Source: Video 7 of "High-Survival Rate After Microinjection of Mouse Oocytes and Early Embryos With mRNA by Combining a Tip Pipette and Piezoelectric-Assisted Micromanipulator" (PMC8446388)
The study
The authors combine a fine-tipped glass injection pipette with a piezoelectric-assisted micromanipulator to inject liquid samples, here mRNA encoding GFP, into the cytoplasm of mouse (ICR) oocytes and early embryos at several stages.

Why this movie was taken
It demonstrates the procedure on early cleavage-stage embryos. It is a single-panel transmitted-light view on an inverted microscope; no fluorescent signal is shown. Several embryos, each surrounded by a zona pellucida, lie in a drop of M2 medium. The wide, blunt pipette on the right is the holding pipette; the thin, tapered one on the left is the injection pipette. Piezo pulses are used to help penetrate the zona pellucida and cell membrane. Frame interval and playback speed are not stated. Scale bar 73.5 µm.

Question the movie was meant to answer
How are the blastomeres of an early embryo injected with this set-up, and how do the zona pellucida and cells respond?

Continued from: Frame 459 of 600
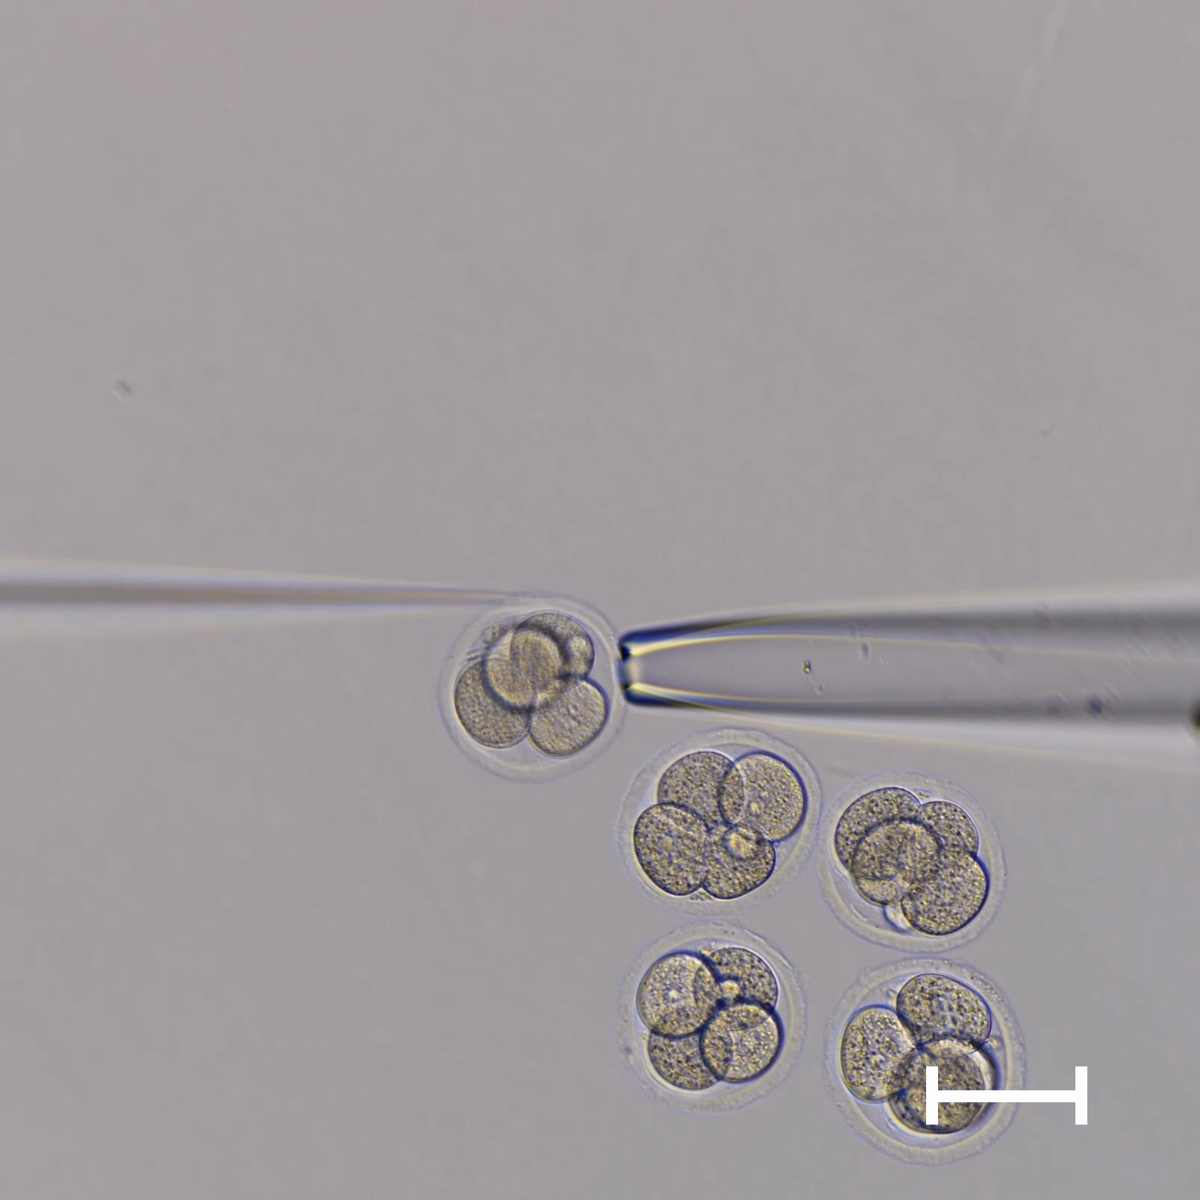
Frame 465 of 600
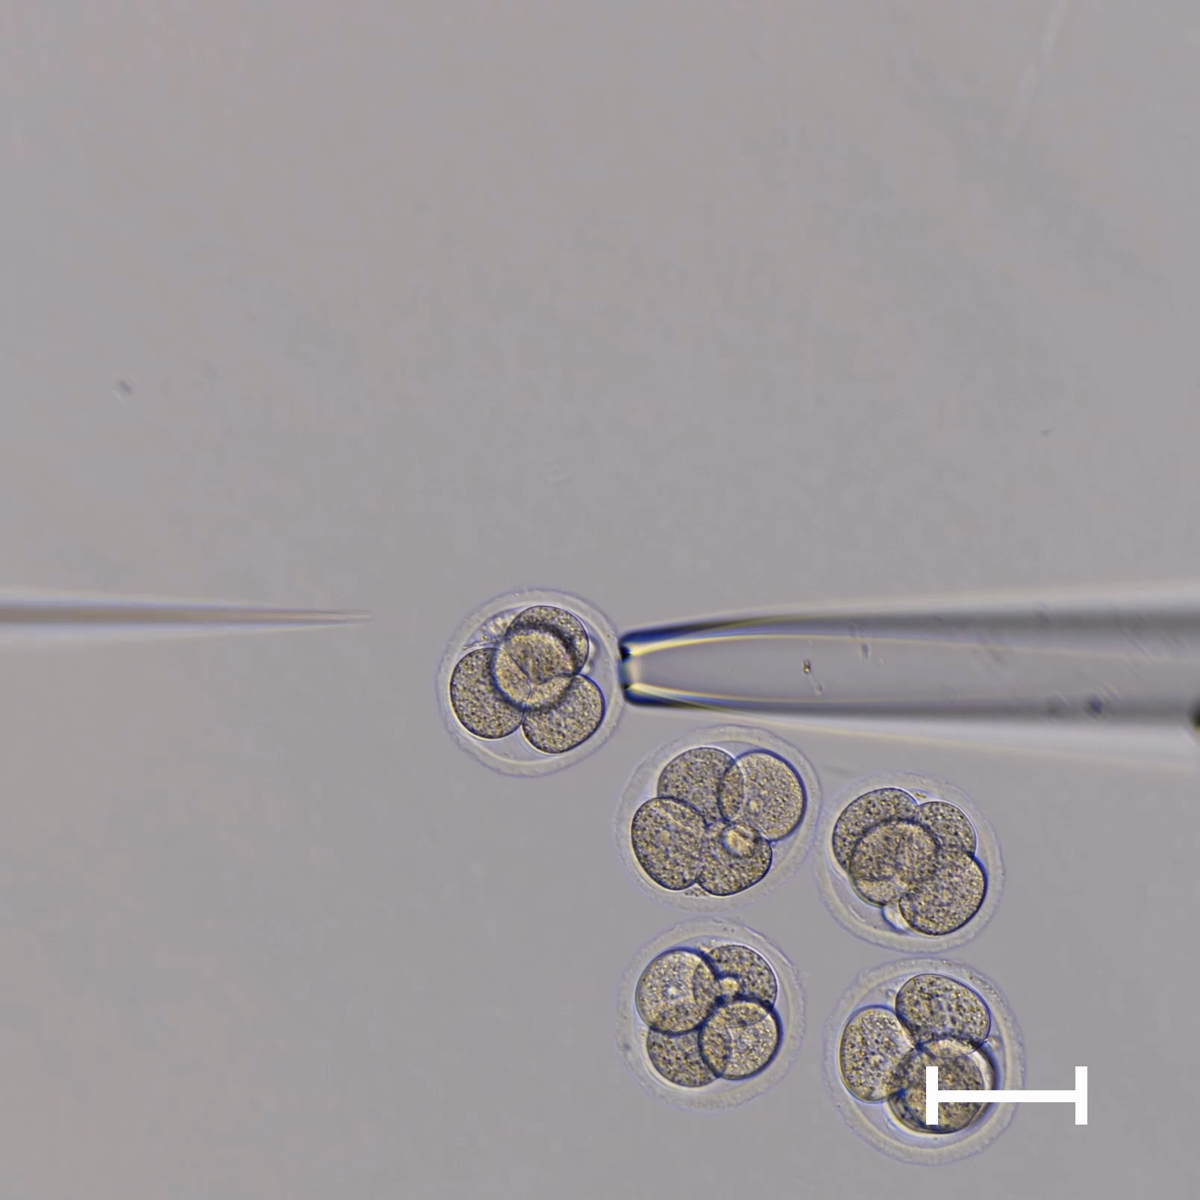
The fifth embryo has been let go by the holder and drawn back, with its cells unharmed and still uninjected. It moved more than its own diameter away while the injection tip stayed almost in place, so outflow from the holder, not a push, probably drove it off. It then paused with its four blastomeres turned into a more overlapped view, and returned quickly as the injection pipette retreated, which fits suction. The neighbours barely moved, so the flow was local.

The embryo ends with nearly its starting arrangement, two lower cells apart and two upper cells overlapped. Slow viscous flow at this scale is nearly reversible, which may be why the turn was largely undone, though chance could do the same.

All borders are now crisp and the granules even, confirming that the earlier softening was defocus, not cytoplasmic change. The round zona is undented, the tip is clear of it, and the accessible lower cell farther from the holder is a likely target. The four treated embryos show no lysis.

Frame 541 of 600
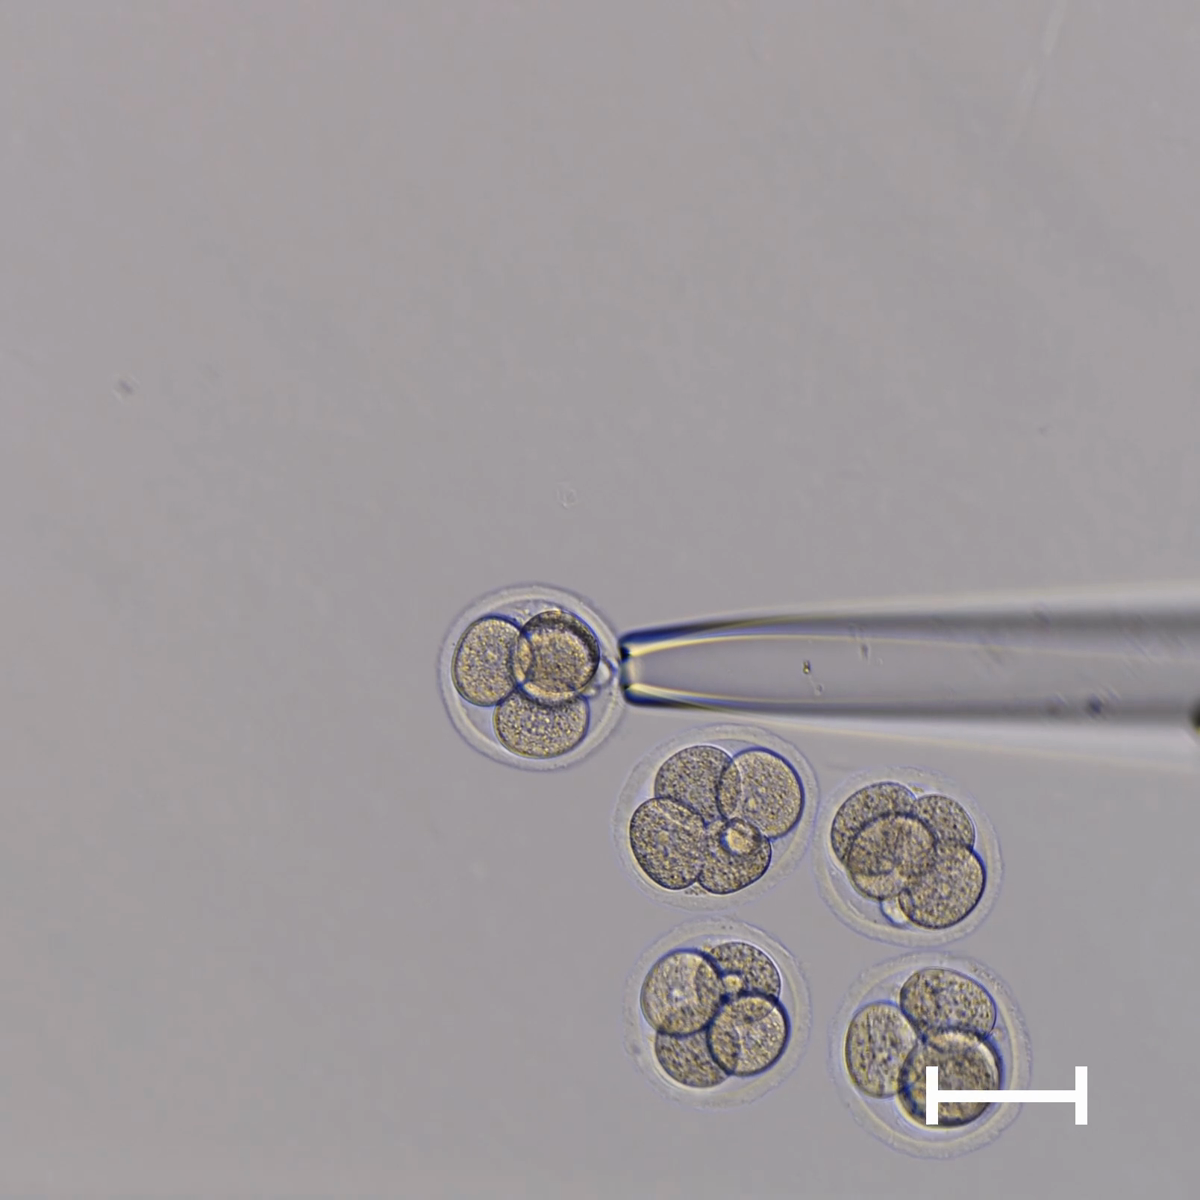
The fifth embryo has been turned once more, and one blastomere has probably been punctured and injected, with no sign of lysis. Its four cells rolled together inside the zona before the tip settled, leaving one lower cell exposed while two upper cells almost coincide. This new view means the target suggested earlier cannot be matched with certainty.

The tip first met the zona near the cleft between two cells, then advanced past it to the lower blastomere and pushed its near edge about 5 µm inward. The shell stayed round, again suiting local drilling. Late in the dwell, with the shaft still in place, the edge sprang part of the way back and the granules of this cell abruptly rearranged, while the neighbouring cell kept its pattern. Membrane rupture followed by a small inflow of liquid would explain both; a slight pull-back alone would not easily alter the cytoplasm.

After complete withdrawal the cell is roughly 5–8% broader across its upper half than before the dwell. Injected liquid could contribute, but cortical rebound or a small tilt could do the same. Its smooth border and granular cytoplasm suggest that the wound resealed quickly. The four treated neighbours also remain intact, though mRNA delivery still needs a later GFP readout.

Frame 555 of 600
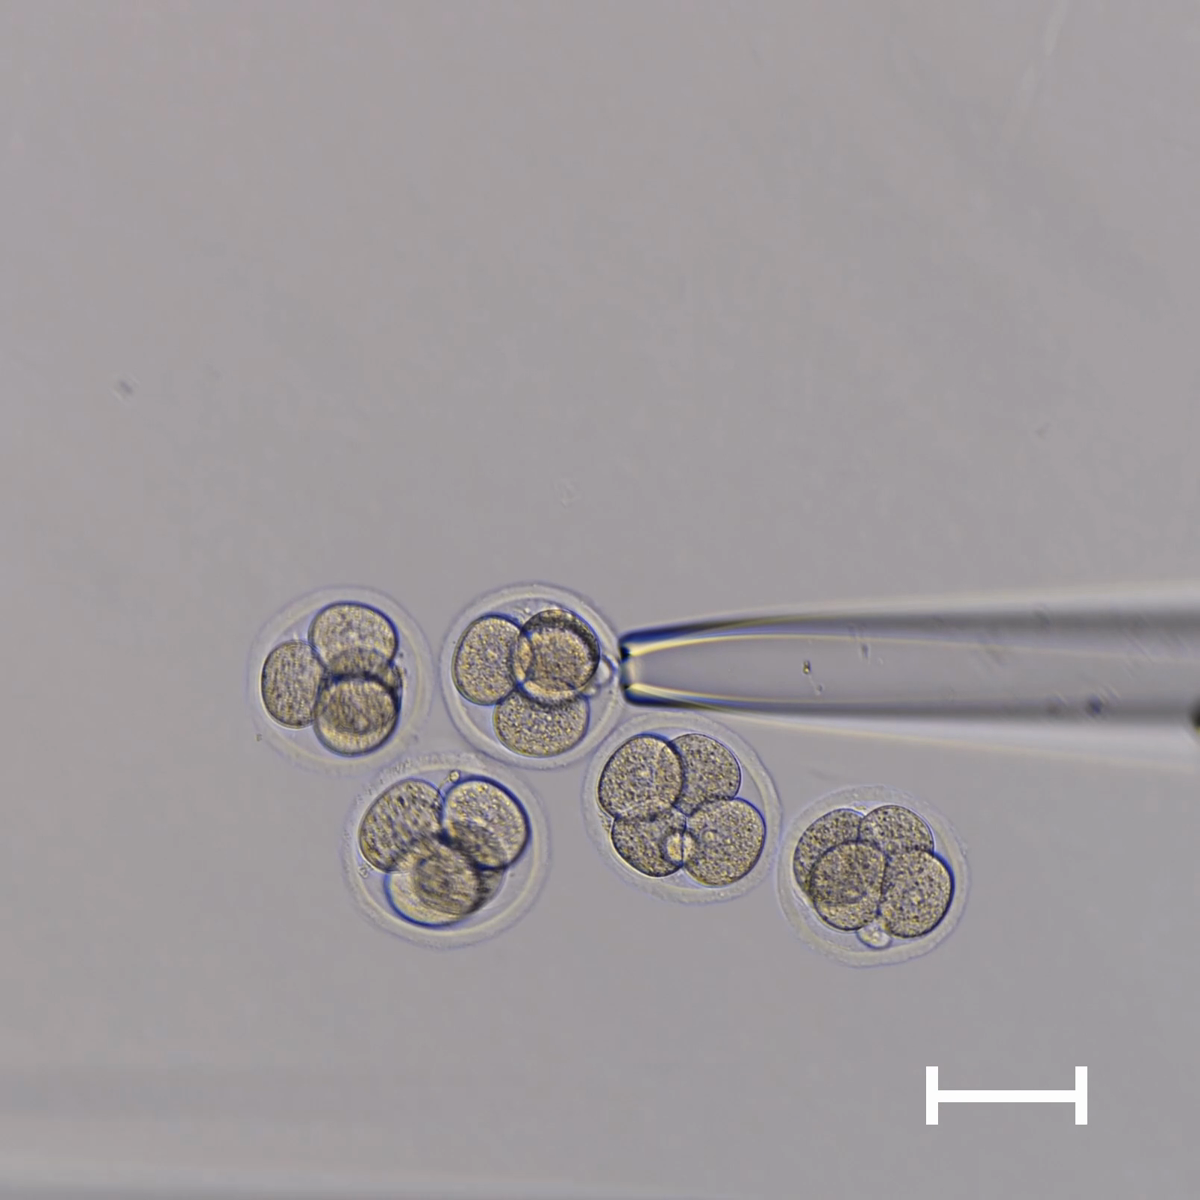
The fifth embryo holds steady after its probable injection while the four earlier-treated embryos are swept together around it, and none of the five shows lysis. Its target blastomere has kept the same slightly broad outline, smooth border and even granularity, so there is no progressive swelling. After the rupture suggested by its recoil, that further supports a membrane that resealed. Its near-stillness also suggests that suction is anchoring the zona.

The injection pipette moved the others in quick bursts separated by pauses. The two farthest from the holder travelled most, ending beside and below the held embryo, while the other two shifted and turned less. Contact plus dragged medium would explain this graded response. Each embryo's blastomeres turned together inside a round zona, so their changed overlaps are new views, not division.

No blastomere squeezes out despite this rough handling, so any zona holes are narrow. The gathering is probably preparation for collection; mRNA delivery remains unproven.

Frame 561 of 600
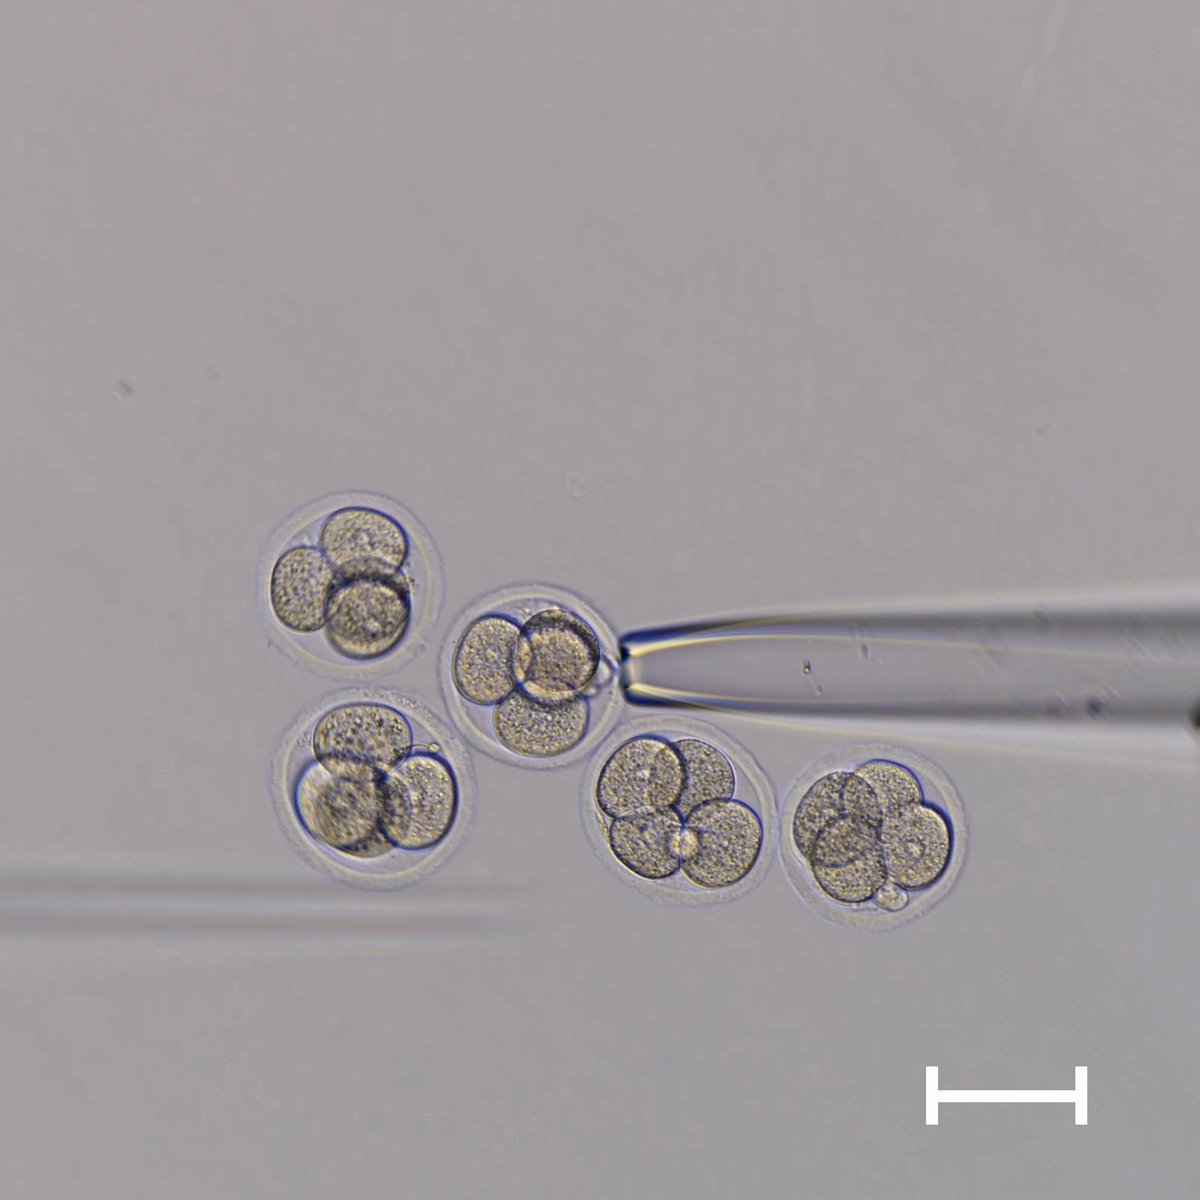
The four earlier-treated embryos are still being herded around the steady fifth, and all of them take it as whole bodies without lysis. As the injection pipette rose out of focus from below, the embryo under the holder's shaft rolled first. Its blastomeres and probable polar body turned together into a new overlap, and it then settled.

The two embryos on the far side from the holder stayed almost still until a late, fast jump. The lower one rolled about an eighth of a turn as it moved, with its cells and a small body near the zona keeping their order. The upper one moved away by roughly half its diameter almost without turning. It was probably pushed through zona contact or carried by dragged medium, whereas off-centre contact would turn the lower one.

The held embryo's cell arrangement is unchanged, and its target cell still shows no delayed swelling or darkening. The zonae stay round with every blastomere inside, further evidence that any holes are narrow; mRNA delivery remains unproven.

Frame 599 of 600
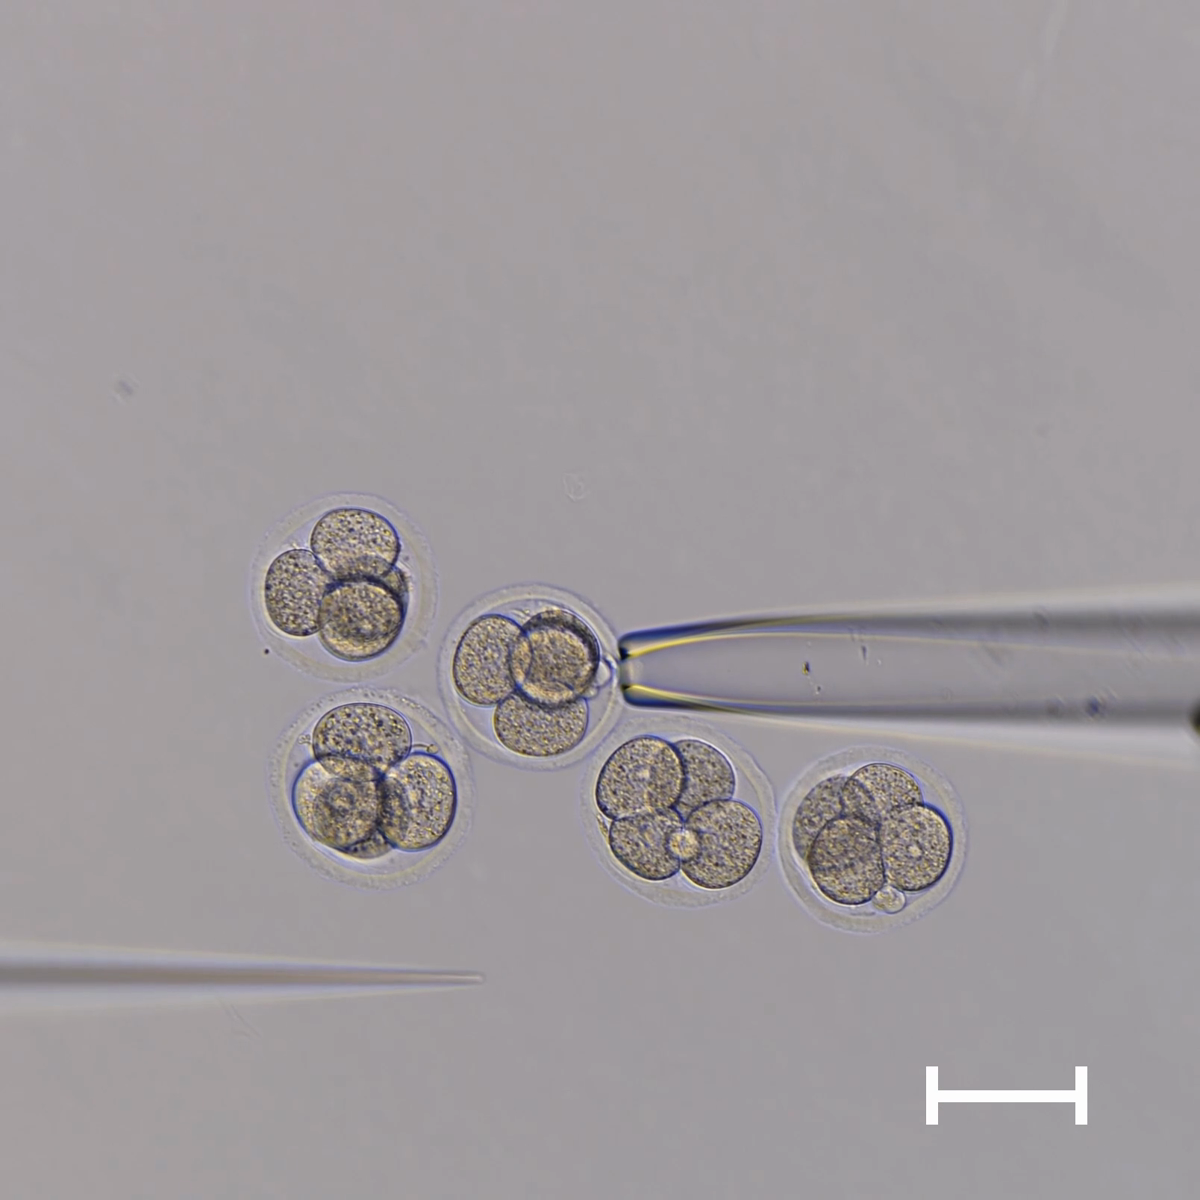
The five embryos have come to rest, and none shows lysis as the movie ends. The injection pipette dropped back into focus early on, well clear of every zona, and then stayed still. Only the embryo farthest from the holder on the upper side kept moving, drifting a few micrometres with a slight tilt. Residual flow or settling probably explains this slow movement, since its neighbours hardly stirred and no tool touched it.

With the field quiet, the cells are easier to judge. Four blastomeres can be made out in each embryo, some only as partly hidden outlines, with no division or compaction. Pale round spots, probably nuclei with nucleoli, are visible in several cells. The held embryo's target cell has stayed the same size, weakening the case for a leaking membrane.

The cells and zonae therefore tolerated handling and probable piecewise puncture over this short period. Delivery, GFP translation and later development remain untested here.

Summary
These mouse embryos divide their cytoplasm among four rounded, weakly adherent blastomeres, held together by an elastic zona pellucida. To act, injected mRNA must pass the zona and then one cell's membrane and actin-rich cortex before ribosomes can translate it. Times are frame numbers because the interval is unknown. Five embryos took turns at the holder. Each was usually rolled until a blastomere was accessible, then had one visible dwell of the tip. In each dwell the zona stayed round while the target cell was pushed inward by about 5–9 µm, held, and then partly sprang back before the pipette was withdrawn (near frames 78, 201, 303, 416 and 529). In the second and fifth embryos the target cell's granules also rearranged at that moment, while the neighbouring cells compared did not. No target cell leaked, collapsed or swelled progressively. From 541 to 561 the treated embryos were herded together, and by 599 all five looked intact, without division or compaction. The membranes had probably broken and resealed.

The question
The movie answers much of it. Suction steadies an embryo, contact and flow turn it, and the tip approaches one blastomere from the side away from the holder, dwells, then withdraws quickly (86–88, 204–205, 308, 420 and 533–534). The zona hardly dents at the drilling site, although it flattens and recovers when pushed sideways (238–257, 439–441); this fits local piezo piercing. The blastomere responds as a soft body: it indents, recoils suddenly while the shaft is still in place, and returns nearly to shape on withdrawal. Rupture of the membrane is the best explanation, with liquid entry best supported in the second and fifth embryos and weakest in the fourth. A slight pull-back of the hidden tip could mimic the recoil alone. Smooth borders through 599 suggest small holes and resealing. The pulses, mRNA delivery, GFP translation and later development are not shown.

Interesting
First, blastomere packing may differ between embryos. Most views suit a tetrahedron, but some show four cells spread apart (213, 459). This could reflect different cleavage orientations; confidence is low because rotation changes the projection. Three-dimensional membrane imaging, with tracking from the 2-cell stage, would test it.

Second, a small body, probably a polar body, often lies in a cleft between blastomeres and stays with them as embryos turn (459, 599). It could be tethered by a remnant of division or simply wedged. I am fairly sure of its position but unsure of attachment. DNA and midbody labels, plus gentle displacement, could distinguish these.

Third, the target cell stayed indented for many frames before it recoiled, and the fifth embryo's cell stayed roughly 5–8% broader across its upper half afterward (528–595). The recoil could time membrane rupture, and the broadening could reflect injected volume, rebound or tilt. I am fairly sure of the recoil, but confidence in its cause is moderate and in the volume gain low. A logged piezo trigger with co-injected fluorescent dextran and three-dimensional volume measurements, compared with mock puncture, would separate them, while a calcium reporter could follow the wound response.

